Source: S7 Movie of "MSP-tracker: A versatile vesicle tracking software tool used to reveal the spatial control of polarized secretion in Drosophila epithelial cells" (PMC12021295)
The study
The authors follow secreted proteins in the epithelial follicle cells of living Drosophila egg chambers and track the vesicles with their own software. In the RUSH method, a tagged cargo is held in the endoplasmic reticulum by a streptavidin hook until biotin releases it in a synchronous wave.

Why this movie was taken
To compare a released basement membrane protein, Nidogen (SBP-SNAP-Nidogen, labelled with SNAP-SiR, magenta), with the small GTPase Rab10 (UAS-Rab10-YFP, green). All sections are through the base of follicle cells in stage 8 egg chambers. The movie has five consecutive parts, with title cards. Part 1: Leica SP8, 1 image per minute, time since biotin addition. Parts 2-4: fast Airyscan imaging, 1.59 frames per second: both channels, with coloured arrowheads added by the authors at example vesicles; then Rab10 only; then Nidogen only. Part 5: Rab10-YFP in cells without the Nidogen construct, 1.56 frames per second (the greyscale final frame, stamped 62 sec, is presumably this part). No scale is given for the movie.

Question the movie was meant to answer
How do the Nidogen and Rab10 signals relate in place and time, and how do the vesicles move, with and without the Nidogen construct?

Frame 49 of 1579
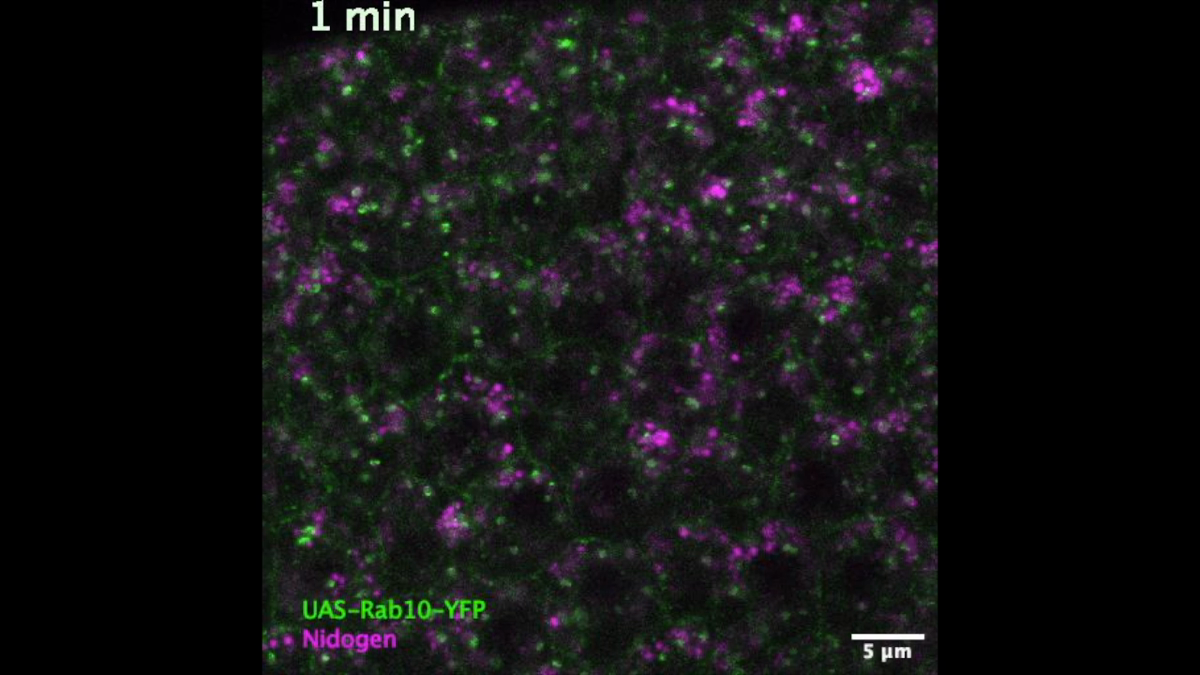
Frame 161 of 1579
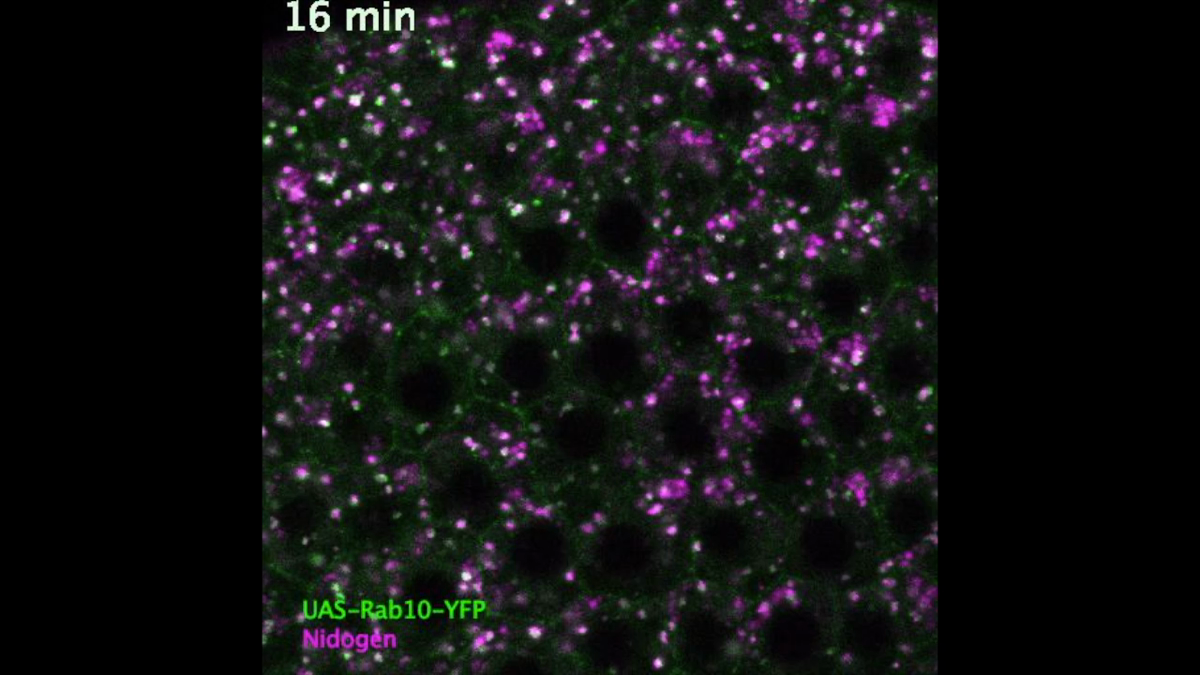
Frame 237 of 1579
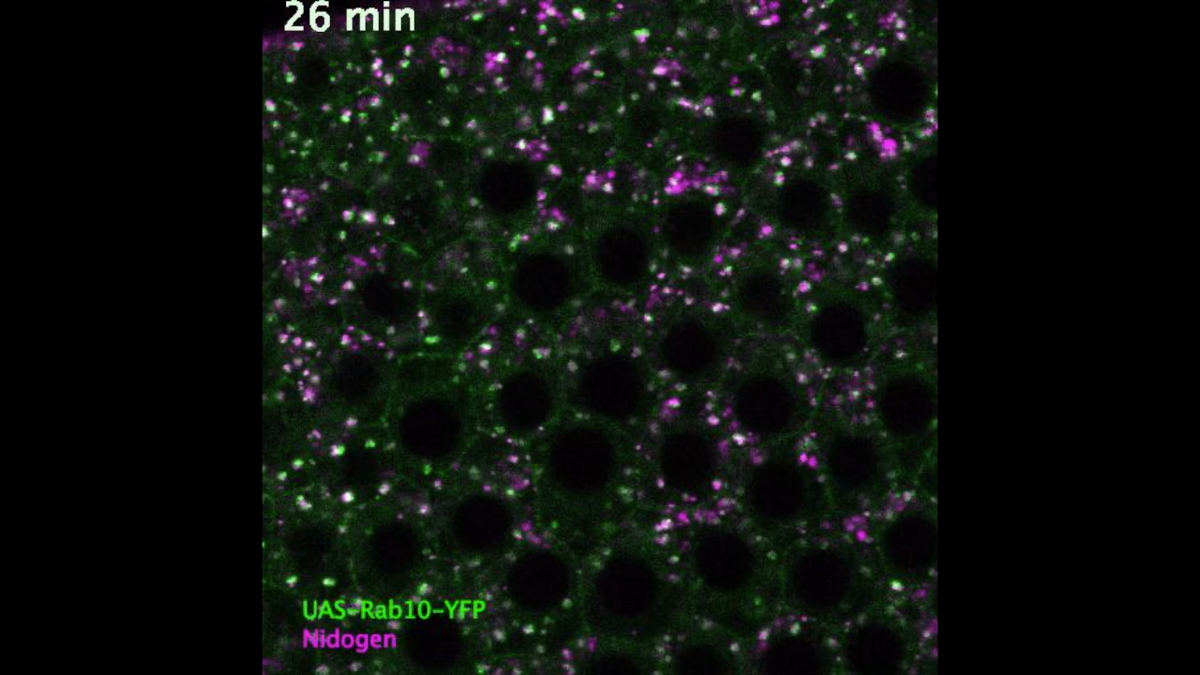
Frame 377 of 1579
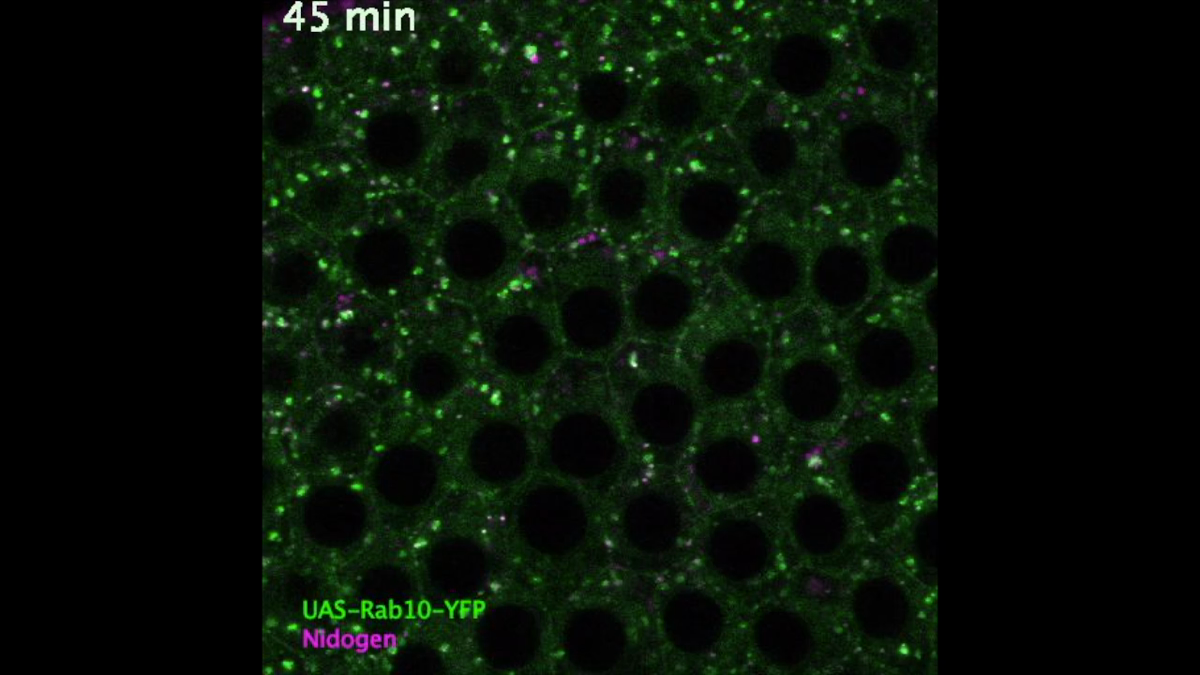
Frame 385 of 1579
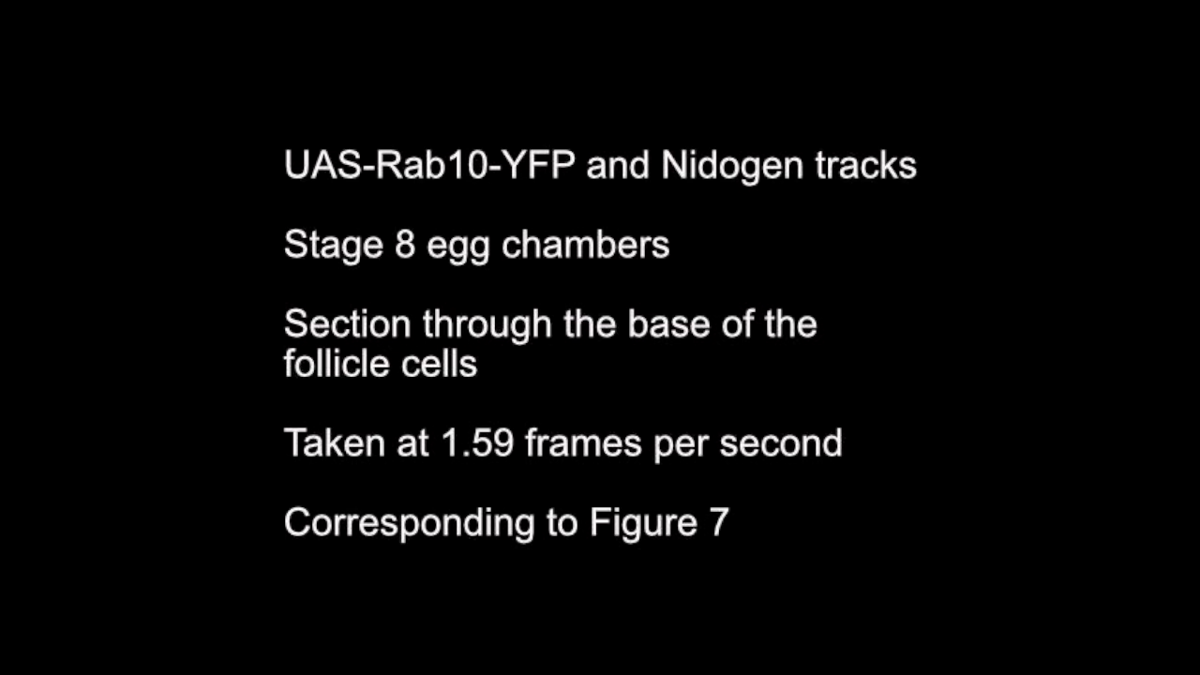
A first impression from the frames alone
Rab10 compartments exist before the Nidogen wave, fill with it, and remain after it has gone. Seen: Rab10 dots are present at 1 min with little Nidogen, become strongly double-positive by 13-16 min, and are Rab10-rich again by 43-45 min. The notes' tracked dots gained about threefold Nidogen with only a small Rab10 rise. Inference: Rab10 marks a standing sorting station that cargo passes through, rather than a coat built anew on each cargo carrier. Apical drift and SiR bleaching could contribute to the later loss but not to the filling.

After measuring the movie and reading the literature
Rab10 dots come first, then gain Nidogen
In one fly egg chamber, Rab10-marked dots are present before the released matrix protein Nidogen reaches them, and they become Nidogen-rich between about 8 and 15 minutes and mostly lose it by 45, as the authors' own graph and legends already say.

Limits first. This is one egg chamber in one optical plane with overexpressed Rab10. No no-biotin control, 3D stack or second Rab10 release movie is available, and two of my own tests went partly against the reader's interpretation.

Follicle cells secrete the basement membrane they crawl on, and Rab10 is needed to send that cargo basally. Does Rab10 mark something already present, or coat cargo as it leaves?

The description holds. About 200 Rab10 dots are visible from the first minute, with low, flat Nidogen for eight minutes. Nidogen then climbs until about 80% of dots coincide with a Nidogen peak, against about 5% for displaced positions. Nidogen relative to Rab10 goes 0.53, 1.37, 0.53 at 7, 15 and 45 min. Display crosstalk accounts for part of the early and late magenta, not for the rise. The rise appears in all image bands and away from nuclei, so the drifting section does not cause it.

Following dots by Rab10 alone, 92 of 297 lasted from 7 to 15 min and 77 of 92 gained Nidogen, 27 of 38 among isolated dots. But shuffling starts and ends among dots gives the same 80%, so these tracks do not prove that a given empty dot filled. Of the 77 gainers, 48 also gained Rab10, and the two gains correlate (rho 0.63). In the reverse test, 12 of 34 Nidogen spots that began Rab10-low acquired Rab10; most did not. In favour of filling, double-positive dots are no harder to trace back during the wave than at plateau, and 36 Nidogen spots already Rab10-positive at 7 min more than doubled their Nidogen while Rab10 rose from 39 to 47. I read this as mostly filling of pre-existing structures (about 60%), with some recruitment or overlap likely.

The decline could be secretion, bleaching or drift, and Nidogen is reduced rather than gone at 45 min. Golgi markers show the same rise and fall in S4. Sorting is untested.

The paper already reports the finding: Fig 7A shows the early dots, Fig 7B the 19-min peak, and the legends say Nidogen transits a Rab10-positive compartment and starts to colocalise with the Rab10 puncta at about 11 min. Outside it, PMC10939200 describes large trans-Golgi Rab10 vesicles beside collagen IV in the same cells, and PMC13408501 describes both filling of pre-existing recycling endosomes and maturation. What remains new is a set of dot-level counts that do not settle the mechanism, plus a small mismatch between the 7A legend and 7B. Interest is low.

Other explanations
1) Rab10 is recruited onto Nidogen-bearing Golgi membranes or carriers as they mature: about 35% as a substantial contributor. For: of Nidogen-linked tracks starting Rab10-low, 12 of 34 (7-15 min), 14 of 41 (9-15) and 5 of 30 (11-17) gained Rab10; gains in the two channels correlate and 48 of 77 gainers also gained Rab10; only 93 of 259 double-positive dots at 14 min trace to 7 min and newly seen ones already carry Nidogen; dot number rises by about 70. Against: most Rab10-low Nidogen tracks stay low (22 of 34, 27 of 41, 25 of 30), trace loss is the same at plateau, and dots moving into focus or passing a neighbour would raise both channels.
2) Optical overlap with adjacent Golgi puncta: about 25% as contributor. For: 50 of 54 non-isolated tracks gain against 27 of 38 isolated; track strips show Nidogen clusters beside the dot. Against: isolated dots still gain.
3) Display crosstalk: rejected for the rise, real for part of the Nidogen read early and late.
4) Section drift: dark nuclear area rises 0.5% to 21%. Not the cause of the fill, but weakens the decline and the dot counts.
5) SiR bleaching: not separable from secretion in the decline.

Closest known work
Nearest: PMC12021295 (source, opened): same transit claim and time course. Left over: dot-level counts only.
PMC10939200 (PLoS Genet 2024, opened, passages): same cells; big Rab10-positive vesicles 1-2 um above the base, beside Col IV vesicles and colocalised with Golgin-245, plus a basal Rab10 tubular compartment containing BM protein, called an intermediate step. Same compartment; no cargo pulse in the passages read.
PMC13408501 (Nat Commun 2026, opened, passages): GPI-anchored cargo is 'gradually transferred to the pre-existing GA-REs', with occasional Rab11a gain on cargo membrane. The same mixture of filling and maturation; human cells, Rab11a.
PMC11567898 (opened, passages): RUSH cargo leaves in ARF1 compartments that mature into recycling endosomes; the maturation rival.
PMC7202783 (opened): Golgi-associated recycling endosomes in Drosophila and human cells hold new cargo temporarily.
PMC7199855 (search abstract only): proteins transit endosomes and exit in a Rab8/10/11-dependent manner.
Zajac & Horne-Badovinac 2022 not found by search; known only through the source.

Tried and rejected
Crosstalk as cause of the rise: rejected by unmixing. Section change as cause of the rise: rejected by bands and away-from-nuclei dots. Chance overlap: displaced controls 2-6%. Excess of newborn dots: not seen. Chance tracks: 0 of 297 survive displaced links. My earlier statement that tracked Rab10 'barely changes' is withdrawn: it holds for the population mean, not for most single tracks. Track gains as proof of identity: rejected, shuffled pairs give the same 80%; start and end Rab10 brightness of the same track correlate only weakly (rho 0.25). Not resolvable here: bleaching versus secretion, no-biotin, endogenous Rab10, 3D.

